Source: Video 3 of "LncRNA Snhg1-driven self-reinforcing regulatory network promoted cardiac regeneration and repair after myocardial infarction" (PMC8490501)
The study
The authors raise or lower Snhg1 in mouse cardiomyocytes, in culture and in the heart, and test what this does to cell cycle activity, cell division and repair after myocardial infarction. They also examine how Snhg1 relates to the transcription factor c-Myc.

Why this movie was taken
It is one of three time-lapse films (Videos 2 to 4) comparing adenoviral treatments of primary cardiomyocytes isolated from 7-day-old mice. From the text and file order, this one shows cells given Adv-Snhg1-MU, a Snhg1 vector whose promoter carries a mutated c-Myc-binding sequence. The companion films show the wild-type-sequence vector and a negative control. Red is TMRE, a fluorescent mitochondrial dye; there is no separate nuclear marker mentioned for the film. Single panel, with no printed clock or scale bar in the frames supplied; frame interval, total duration and scale are not given in the text available.

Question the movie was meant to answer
Does a labelled cardiomyocyte show any nuclear or cell division during filming, and if so, of what kind?

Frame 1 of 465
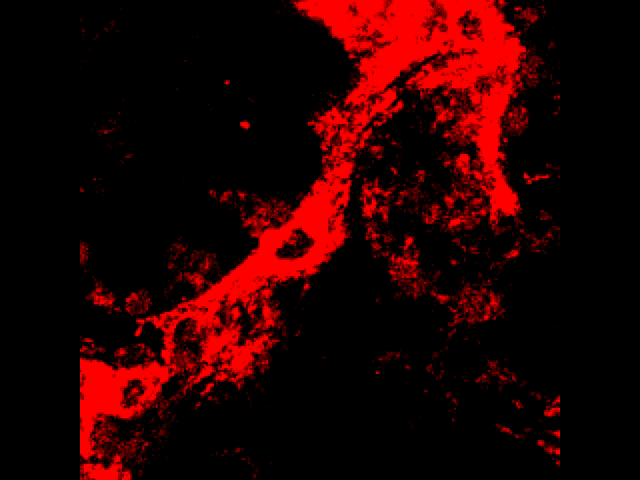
These are mouse heart muscle cells at postnatal day 7, an age when most cardiomyocytes are leaving the cell cycle. Many make a last round of DNA synthesis and nuclear division without cytokinesis, which leaves them binucleate. Their contraction depends on oxidative metabolism, so mitochondria pack the cytoplasm. TMRE accumulates in those mitochondria according to their membrane potential, and the nucleus, having none, appears as a gap in the dye. A dividing cardiomyocyte would be expected to lose that gap as its nuclear envelope breaks down, often rounding up, and then form two gaps, in one cell or in two separated by a furrow. The vector tests whether Snhg1 can drive this when the c-Myc-binding sequence in its promoter is mutated, probably weakening c-Myc's control of it.

At the start, the central elongated cell is in an interphase-like state: it is spread, strongly energized, and has one clear oval nucleus, with no rounding or furrow. TMRE-rich neighbours adjoin it at both ends, some with nuclear gaps of their own, but the saturated signal hides the borders, so nuclei per cell are uncertain. The dimmer, patchy cells around them have fewer or less polarized mitochondria and are possibly fibroblasts or out-of-focus myocytes.

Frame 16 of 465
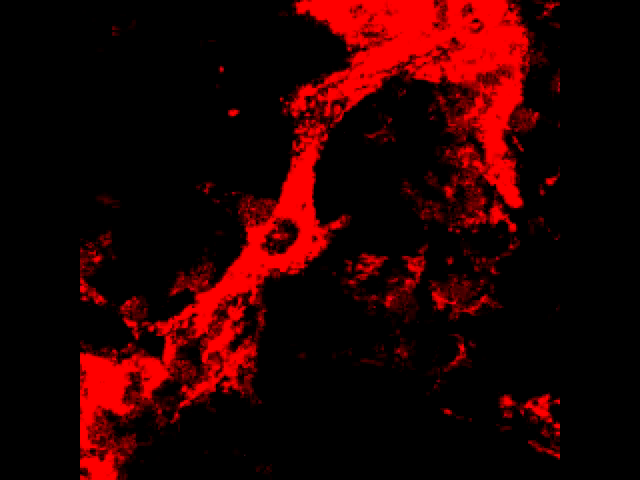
The central cardiomyocyte is remodelling its shape while staying in an interphase-like state. Its arm toward the large upper cell mass narrows and swings away from the dim neighbour, leaving a smooth, concave free edge, while a short side process forms beside the nucleus and persists. In other adherent cells, such inward-curved edges arise when actomyosin tension pulls on membrane held between adhesions, so this arm is probably under tension. The dim neighbour's TMRE signal disappears from the space beside it, most clearly by the end of the interval. That cell may be retracting or losing mitochondrial potential; a focus change could also contribute.

The nuclear gap becomes rounder but stays single and bounded. TMRE signal within it probably comes from mitochondria above or below the nucleus. The cell remains strongly energized, without whole-cell rounding or a furrow, so the narrowing gives no evidence of cytokinesis. Nuclear gaps in the lower neighbours blur, but no pair of daughter nuclei can be made out.

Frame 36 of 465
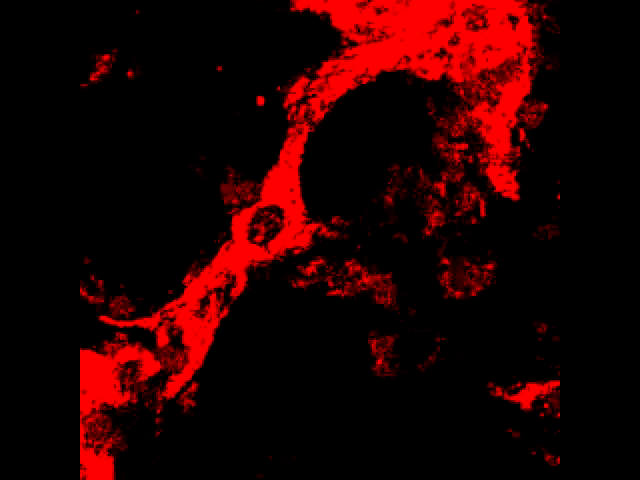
The central cardiomyocyte is now drawing in its lower, fan-shaped end, continuing the remodelling seen in its upper arm. The fan's broad, ragged margin shrinks gradually, then abruptly tightens into a smooth, inward-curving edge just before the current frame, as the cell body and nucleus shift away from that side. This sequence fits weakening adhesions followed by a quick release under actomyosin tension, though neither adhesions nor actin are labelled. On the opposite side, a thin TMRE-positive process becomes continuous with the cell and lengthens past a dim neighbour, so the cell is probably exploring or gaining attachment there while losing it elsewhere. The side process beside the nucleus, described earlier as persistent, has shortened and become ragged.

The nuclear gap remains single and oval; the flecks within it change without forming two gaps. With mitochondria still strongly polarized and no rounding or furrow, this is movement and retraction in an interphase-like cell, not visible division.

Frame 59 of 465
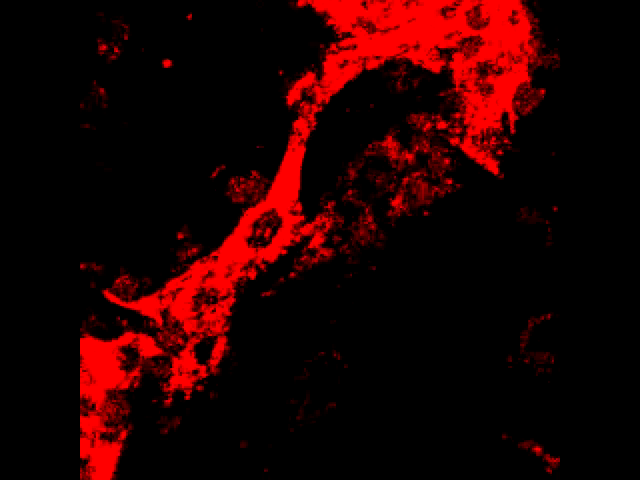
The lower fan of the central cardiomyocyte is spreading again after its quick release: its smooth, inward-curved edge becomes ragged and bulges outward, probably as new protrusions take hold. The opposite thin process broadens at its base but gains little length, while the upper arm thins and turns patchy near the large cell mass, consistent with continued pulling along the cell's axis.

Within the fan, mitochondria rearrange around two gaps. A mottled oval region gives way to a diffuse gap and a sharper one, and the sharper gap then moves toward the tip. These could be nuclei, but vacuoles or openings in thin cytoplasm are also possible, and the sequence alone does not establish nuclear division. The fan, treated earlier as part of this cell, might instead be an overlapping neighbour.

The original nuclear gap stays single and oval, with no rounding or furrow. Dim neighbours migrate toward the central cell and upper mass, closing the space between them.

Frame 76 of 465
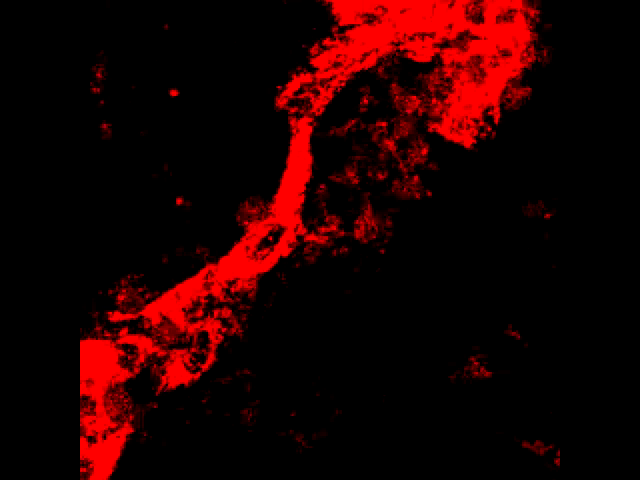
The central cardiomyocyte is drawing into a slimmer, straighter strap between its neighbours, while the fan at its lower end increasingly looks like a separate, overlapping cell. Dense mitochondria gather along the central cell's axis, leaving a patchy, weakly labelled zone between it and the fan. The fan's lower gap persists and ends as a fleck-filled oval ringed by TMRE, which fits a nucleus with perinuclear mitochondria better than a vacuole. I would therefore revise the earlier reading: the fan's renewed spreading was probably a neighbour's movement. This separation is not cytokinesis, since no nuclear division preceded it in view.

The upper arm, previously thin and patchy, fills with TMRE signal, so mitochondria or cytoplasm have probably shifted into it, while the thin lower process shortens. The nuclear gap stays single but narrows along the cell's axis, as expected if tension or lateral narrowing compresses the nucleus. The upper mass pulls in its pointed tail as dim neighbours advance beneath its arch.

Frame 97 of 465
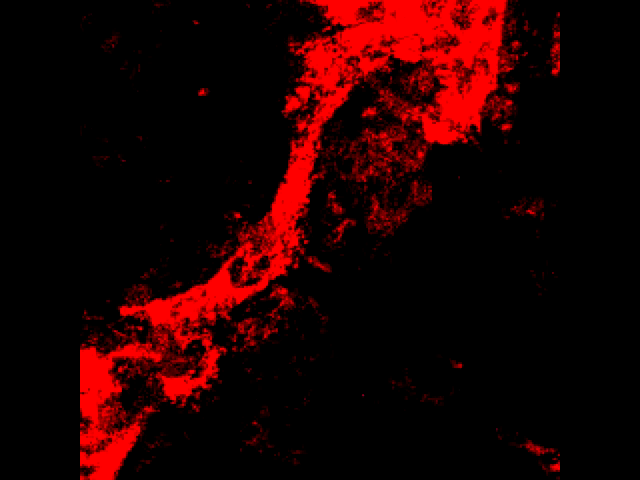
The central cardiomyocyte's nucleus relaxes from its narrowed shape and shifts toward the lower end of the cell, while that end draws in and its thin process becomes blunter. The nuclear gap widens progressively into a broad oval, so the earlier narrowing was reversible, as expected if changing tension and cell width deform an intact nucleus.

TMRE-positive flecks multiply across the gap, and by the current frame a band splits it into two dark lobes. This could be an early sign of two nuclei, but the outer rim stays continuous and the fleck pattern keeps changing. Mitochondria lying over or under one nucleus are the likelier explanation. With no rounding or furrow, division is not established.

The fan cell's gap fills with TMRE signal and then reopens inside a curved rim, so its mitochondria are probably shifting around or across its nucleus. Dim neighbours pull back from the central cell's flank, leaving a clearer space beside its arm.

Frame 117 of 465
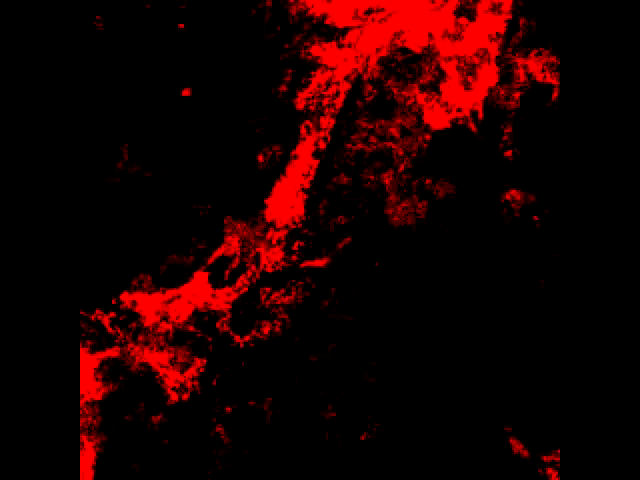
The central cardiomyocyte keeps one nucleus while its mitochondria are redistributed along the cell. The band that split its nuclear gap breaks up, leaving a clearer single oval with a few shifting flecks, so mitochondria over or under one nucleus now explain the two-lobed look better than nuclear division. In the arm, TMRE signal thins toward the upper mass and condenses into a blunt block, while the link from that block to the nuclear region turns patchy late in the interval. Stretching or mitochondrial movement could thin this link; two overlapping cells parting is also possible. Without preceding nuclear division, it is not evidence of cytokinesis.

A second rimmed gap forms in the dim, patchy material beside the central nucleus and persists. It is probably a neighbour's nucleus, or an opening between cells, rather than a daughter nucleus, because the original gap never disappeared. The lower mass abruptly withdraws its diagonal extension early on, and the fan cell's rim later becomes ragged.

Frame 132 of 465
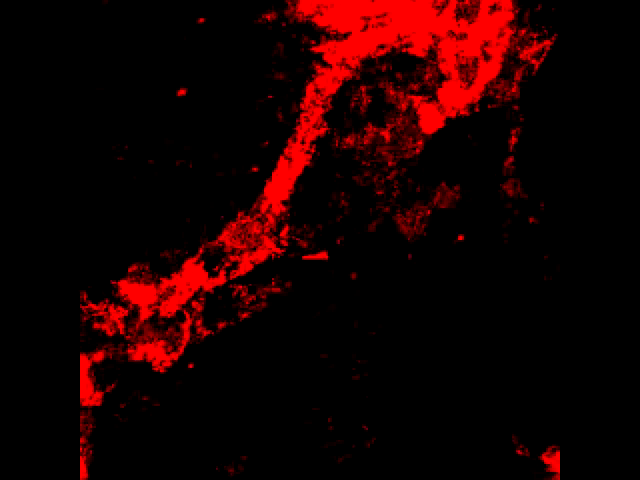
The central cardiomyocyte is evening out its mitochondria along its length as the cells around its lower half draw into a tighter, straighter bundle. The blunt TMRE-rich block in the arm lengthens into a narrow strap continuous with the upper mass, and the patchy link to the nuclear region partly fills in. That weakens the earlier suggestion of two cells parting there.

The nuclear gap, briefly crossed by a band again, contracts into a small, irregular space as mitochondria close in. Beside it, a dim patch already present becomes a mottled oval. This could be a second nucleus overlain by mitochondria, or an overlapping neighbour, but no visible division produced it.

The flanking gap stretches and flattens along a straight outer edge before its rim breaks up, which suits a thin cell under tension better than a daughter nucleus. The fan cell withdraws its tip behind a curved edge, and the upper mass loses its ragged spikes, leaving a rounded lobe. No whole-cell rounding or furrow appears.

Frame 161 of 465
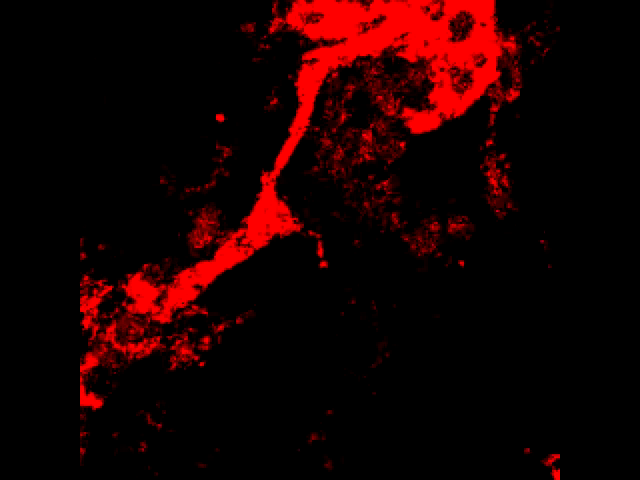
The central cardiomyocyte is drawn into a tight, tension-bearing strap and loses its nuclear gap, possibly because it is entering mitosis. The gap fills, reopens as a small ragged space, then disappears at about frame 150. The cell body becomes evenly stippled with TMRE signal, as it would if mitochondria entered the region of a dismantled nucleus, and then packs to saturation. Crowding over an intact nucleus could look the same, and this gap has filled and cleared before. The cell does not round up, but in other work cultured neonatal mouse cardiomyocytes divided their nuclei while spread and attached (PMC4558647), so its stretched form does not exclude mitosis. Small dark spots flicker on either side of the lost gap, too faint to call nuclei.

The arm thins to a narrow strap still joined to the upper mass, and mitochondria form a dense triangle where it meets the body. This neck lies beyond the nuclear region, so it is not a furrow. From the triangle's free corner a thin, beaded process bends, seems to detach and is linked again by a faint thread, so it is probably a retraction fibre or fine protrusion.

The mottled oval separates as a dim patch, favouring an overlapping neighbour over a second nucleus.

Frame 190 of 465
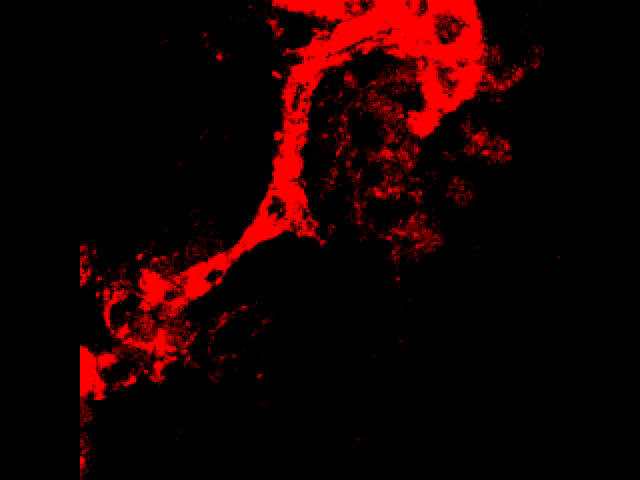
The central cardiomyocyte has probably divided its nucleus and now pinches between the two halves without cutting through. Two small TMRE-free gaps emerge on opposite sides of the place where the single gap was lost. The one toward the fan cell is distinct early; the one at the base of the arm flickers before it clears. Over the interval they move apart by about half their starting distance and each enlarges about fourfold, as daughter nuclei would while re-forming. Between them the cell narrows to about a third of its earlier width, thinnest near frames 177–182, like a cleavage furrow, and then begins to widen again. Neither chromosomes nor a contractile ring is labelled, and the split itself was hidden, so stretching between attachments, two overlapping cells or vacuoles remain possible. The waist stays connected, so cytokinesis is not completed.

The arm broadens steadily toward the upper mass and turns patchy, so cytoplasm and mitochondria are probably spreading into it as the pull eases. The beaded process shortens into a stub at the body's corner, supporting a retraction fibre or fine protrusion being drawn in.

Near the fan cell, mitochondria rearrange into a curved rim around a gap, while dim neighbours keep shifting beneath the arch.

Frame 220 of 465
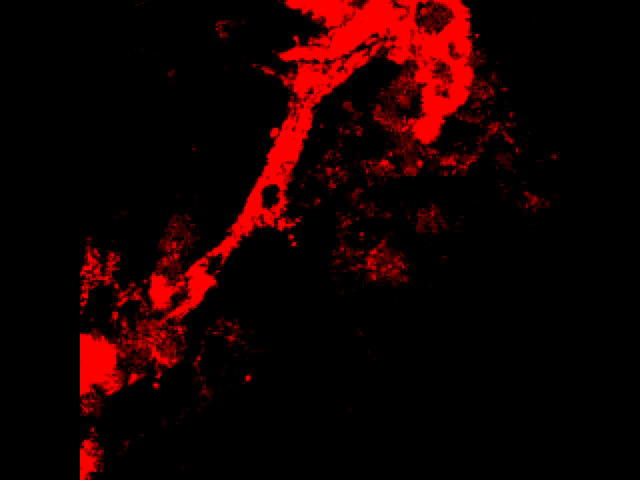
The central cardiomyocyte is straightening into a taut strap in which two probable nuclei stay joined by one bridge of cytoplasm. The gap at the base of its arm widens early, then persists as a sharply bounded oval. The smaller gap beyond the waist also persists and grows slightly, ending irregular and open toward the cell's edge, probably because little cytoplasm surrounds it there. The two gaps stop moving apart. The waist lengthens into a more even bridge about twice as thick as at its thinnest, so the earlier pinching has stalled instead of cutting the cell in two. This fits a cardiomyocyte becoming binucleate, although the smaller gap could still be a space between strands or overlapping cells.

The arm's curve flattens and its patches fill with TMRE signal, probably as tension realigns cytoplasm and mitochondria. The corner process, last seen as a stub, re-extends, then thins and breaks into beads, suggesting a failed attachment.

Beyond the fan cell, whose curved rim disperses, a TMRE-rich cell swells into view and rounds up. Rounding can precede mitosis, but contraction or migration is equally possible because much of it lies outside the field.

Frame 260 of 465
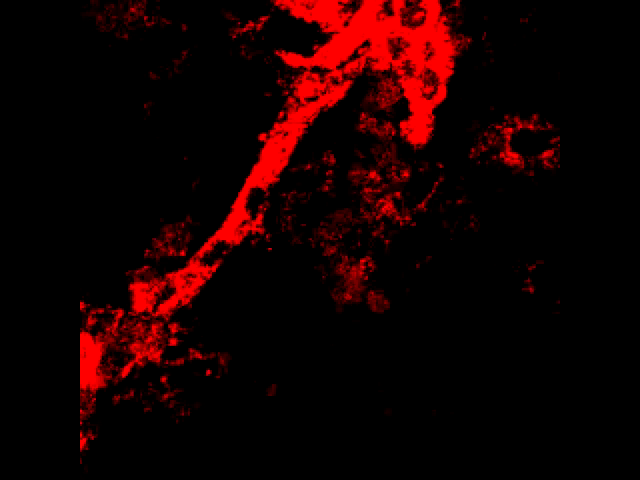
The central cardiomyocyte draws its two nuclear gaps back toward each other, shortening their spacing by about a quarter, as expected if a stalled division is relaxing into a binucleate cell. Mitochondria remain dense on one side of the arm's gap, but the rim facing the dim neighbours thins and opens, then becomes a ragged, partial border, so this nucleus probably lies off-centre under thin cytoplasm. Around the second gap the strap is reduced to thin strands on either side. Early on it looks almost interrupted there, but the strands are continuous again afterwards. That thinning runs through the gap itself and not midway between the two gaps, so it is probably sparse mitochondria around a nucleus and not a furrow; a space between strands remains possible. The waist thickens late. The corner process re-extends as a prong, then shortens again, suggesting another failed attachment.

Beside the upper mass, a dim cell migrates outward, and its mitochondria end up ringing a clear gap, probably its nucleus. Additional gaps in the mass could be nuclei, vacuoles or thin cytoplasm. The rounded cell beyond the fan slips partly out of view, helped by field drift, without visible division.

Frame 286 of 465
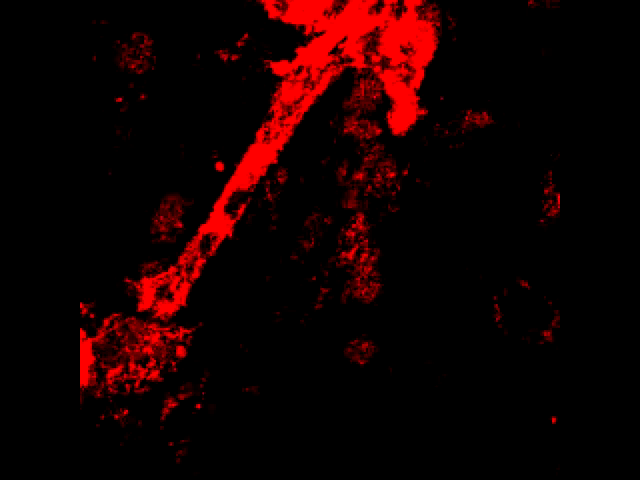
The central cardiomyocyte is consolidating into a straighter strap as its two nuclear gaps come to lie about half as far apart as at their widest. The second gap, long and bordered by two strands at first, partly fills with flecks and shortens into a small oval, while the waist between the gaps becomes shorter and thicker. A furrow that had succeeded would have thinned and parted here, so this continues to suggest two nuclei settling in one cell, with strands or overlapping cells still possible. The arm-side gap is re-enclosed, partly filled and then stretched into an angular opening, fitting a nucleus under shifting mitochondria.

Near the upper mass, the two ragged strands of the arm merge into a broad band with narrow, parallel gaps, as expected if mitochondria align along a tensioned, probably myofibril-filled axis. A small TMRE-rich bead leaves the arm's flank early and stays separate. It is probably a pinched-off process or bleb, far too small to be a daughter cell.

The fan cell's mitochondria spread into a meshwork, leaving its border with the strap clearer. The ringed cell beside the upper mass migrates out of view, against the field's drift, while dim cells gather into a column beneath the arch.

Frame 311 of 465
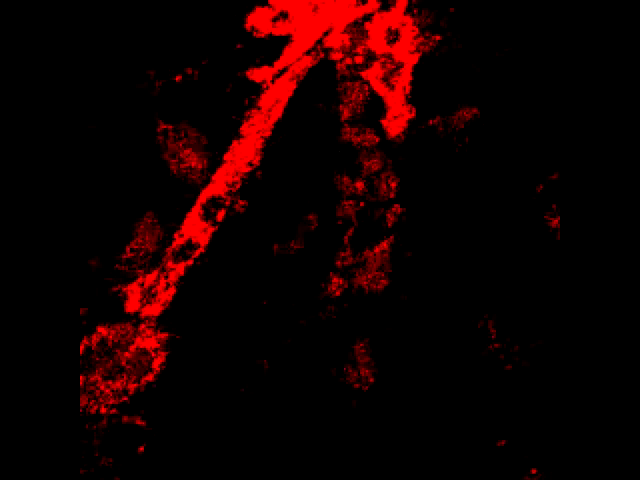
The central cardiomyocyte is pulling into a more even strap, and its mitochondria now frame two gaps in line along the axis at a nearly constant spacing. The arm-side gap is enclosed again, while the one beyond the waist widens into a similar, well-bounded oval as the waist thickens. Two matched gaps travelling together favour one binucleate cell, although overlapping cells or a space between strands remain possible. Nothing divides in this interval.

A cleft lengthens between the arm and a prong of the upper mass, probably as parallel, overlapping processes slide apart under tension. It runs along the arm rather than across it, unlike a furrow. The bead, which I said stayed separate, reaches the strap's flank as a dim cell migrates toward it, then can no longer be distinguished. The fan cell's meshwork gathers into a rim around two dim areas, possibly nuclei.

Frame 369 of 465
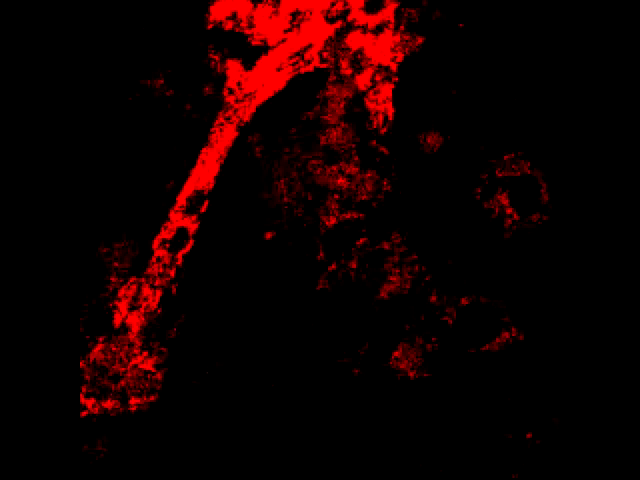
The central cardiomyocyte is being pulled into a narrower, bent strap as its anchorage to the upper mass shifts. The lengthening cleft closes, and the arm and prong merge into a broad, triangular junction with a concave inner edge. This suggests tension is now shared between two directions, and the cleft's closure fits overlapping processes sliding rather than cells separating.

The two in-line gaps blur and reopen repeatedly. They end as one opening to the flank and one cleanly ringed oval, separated by a mitochondrial band. Their recurrence in the same order along the axis favours two nuclei in one cell, but without a nuclear marker, overlap or spaces between strands remain possible. No nuclear division or furrow is visible.

The strap's lower end becomes patchier, and the fan cell's rim and dim areas give way to a flecked mass, probably as mitochondria redistribute. A dim cell condenses beside the strap, then spreads toward the column beneath the arch. Two ringed cells, probably with perinuclear mitochondria, become clearer on the far side; one migrates inward.

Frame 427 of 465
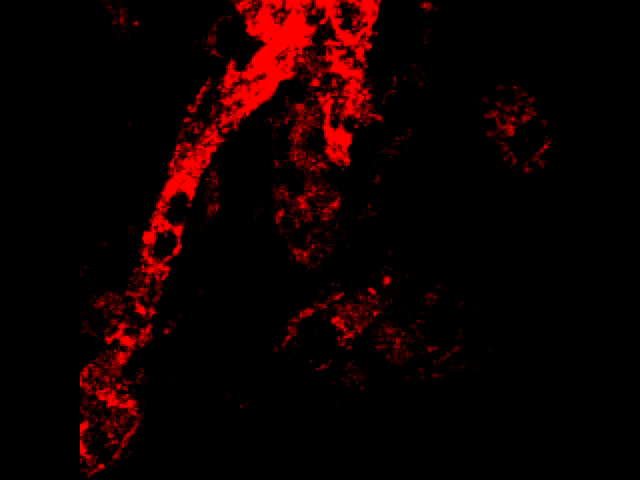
The central cardiomyocyte keeps two compartments in line along its axis while mitochondria redistribute around them. The upper gap, at first open to the flank, fills with flecks, is then enclosed and stays clear; the lower one blurs and leaks to the flank midway, then returns as a neat oval. They end as similar, closely spaced gaps, strengthening the case for one binucleate cell, though overlap cannot be excluded. Both were present beforehand and no furrow forms between them, so this is not a division caught on film.

TMRE signal packs just above the upper gap while the arm turns patchy and broadens, and a thin strand splays from its outer edge, probably as tension eases. The fan cell lengthens away from the strap behind a curved rim.

The upper mass's free limb extends around a ringed gap, probably a nucleus, which later opens sideways. A dim cell on the far side gathers into a compact, brighter form around one gap, migrates toward the column, then spreads without visible division.

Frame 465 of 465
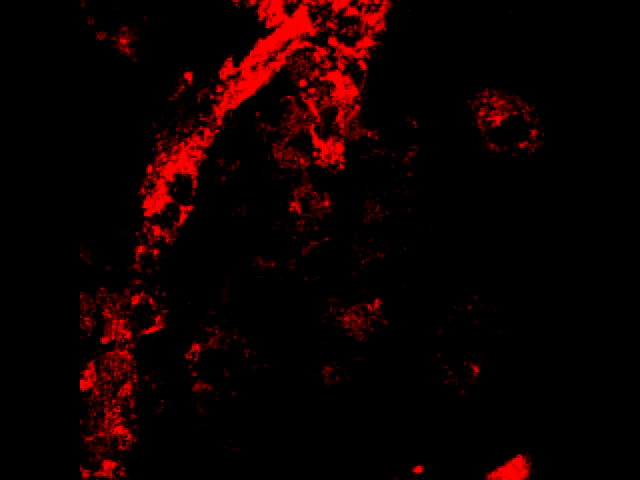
The central cardiomyocyte ends the film with two gaps still in line along its axis as its lower end draws toward the upper mass. Both gaps shift in that direction together, with mitochondria thickest along their outer flank. Below them the strap thins to scattered flecks, leaving only a sparse link to the fan cell. This resembles retraction or two cells sliding apart rather than cytokinesis, because the break lies beyond both gaps, not between them. The arm's splayed strand fragments, probably as its outer attachment fails.

A ringed dim cell migrates toward the fan cell, leaving a compact neighbour behind; without visible mitosis, they are probably overlapping cells parting. An intensely TMRE-positive body enters at the field's edge and slides along it until almost out of view, so it is probably one loosely attached cell.

No completed cytokinesis was captured. The persistent pair, which can be followed back to the stalled waist mid-film, fits a nuclear division that ended in binucleation, although the split itself was hidden by crowded mitochondria. One cell cannot establish the mutant vector's overall effect.

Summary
Postnatal day-7 cardiomyocytes are packed with mitochondria, which take up TMRE according to membrane potential and leave nuclei as dark gaps. At frame 1 the central cell was spread and strongly labelled, with one clear gap. Over frames 16–76 its arm narrowed and it became a slimmer strap, while the fan at its lower end came to look like an overlapping neighbour. The gap narrowed by frame 76 and widened by 97, as expected of an intact nucleus under changing tension. It filled and reopened, then disappeared at about frame 150 as the cell drew tight. By about frame 164 two small gaps were emerging, one on each side. They moved apart and enlarged while the waist between them narrowed, thinnest at 177–182, then thickened. The gaps came to rest about half as far apart as at their widest by 286 and stayed in line to 465. The cell straightened, bent, then thinned below the pair, while dim neighbours, possibly fibroblasts, migrated around it. Actomyosin tension probably drove the reshaping, but neither actin nor adhesions were labelled.

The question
The central cell probably divided its nucleus but not its body. It showed one gap in the strap, with brief interruptions, until frame 148, and two from about 164 to the end. The pair appeared on either side of the lost gap, separated and grew, and a furrow-like waist formed between them but relaxed without cutting through. That sequence fits nuclear division with failed cytokinesis, leaving a binucleate cell. I have moderate confidence: the split itself was hidden by crowded mitochondria, no nuclear marker was used, and a masked second nucleus, an overlapping cell or a cytoplasmic opening remains possible. The late break below both gaps is not cytokinesis. One cell cannot show what the promoter mutation does.

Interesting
First, the hidden nucleus, the separating gaps and the transient waist (frames 150–220) occurred without cell rounding. In other work, cultured neonatal mouse cardiomyocytes divided their nuclei while spread and attached (PMC4558647). In the paper's Video 1, one labelled cell also fills its gap, shows two and forms a thin bridge, but then separates. A live histone reporter with a membrane marker would decide whether this cell's furrow regressed.

Second, the central strap kept about half its labelled area at display saturation at most sampled times until about frame 286, apart from a dip near 146, then fell to under a fifth by 465; the upper mass also dimmed. Mitochondria may have depolarized, thinned out or redistributed, though bleaching, phototoxicity or focus could contribute. I am confident of the change, not its cause. A potential-independent mitochondrial marker, lower light exposure and an end-point uncoupler would help separate these.

Third, the central cell behaved as a tensioned strap, with a reversibly narrowed nuclear gap (76–97) and a corner process that repeatedly extended and shortened (161–260). In neonatal rodent cardiomyocytes, rigid substrates favoured binucleation and compliant ones cytokinesis (PMC4558647), so pulling between cells might have opposed completion here. I am moderately confident of tension; its effect on division is a guess. Laser cutting of the arm or mild myosin inhibition, with nuclear and actin reporters, would test both.

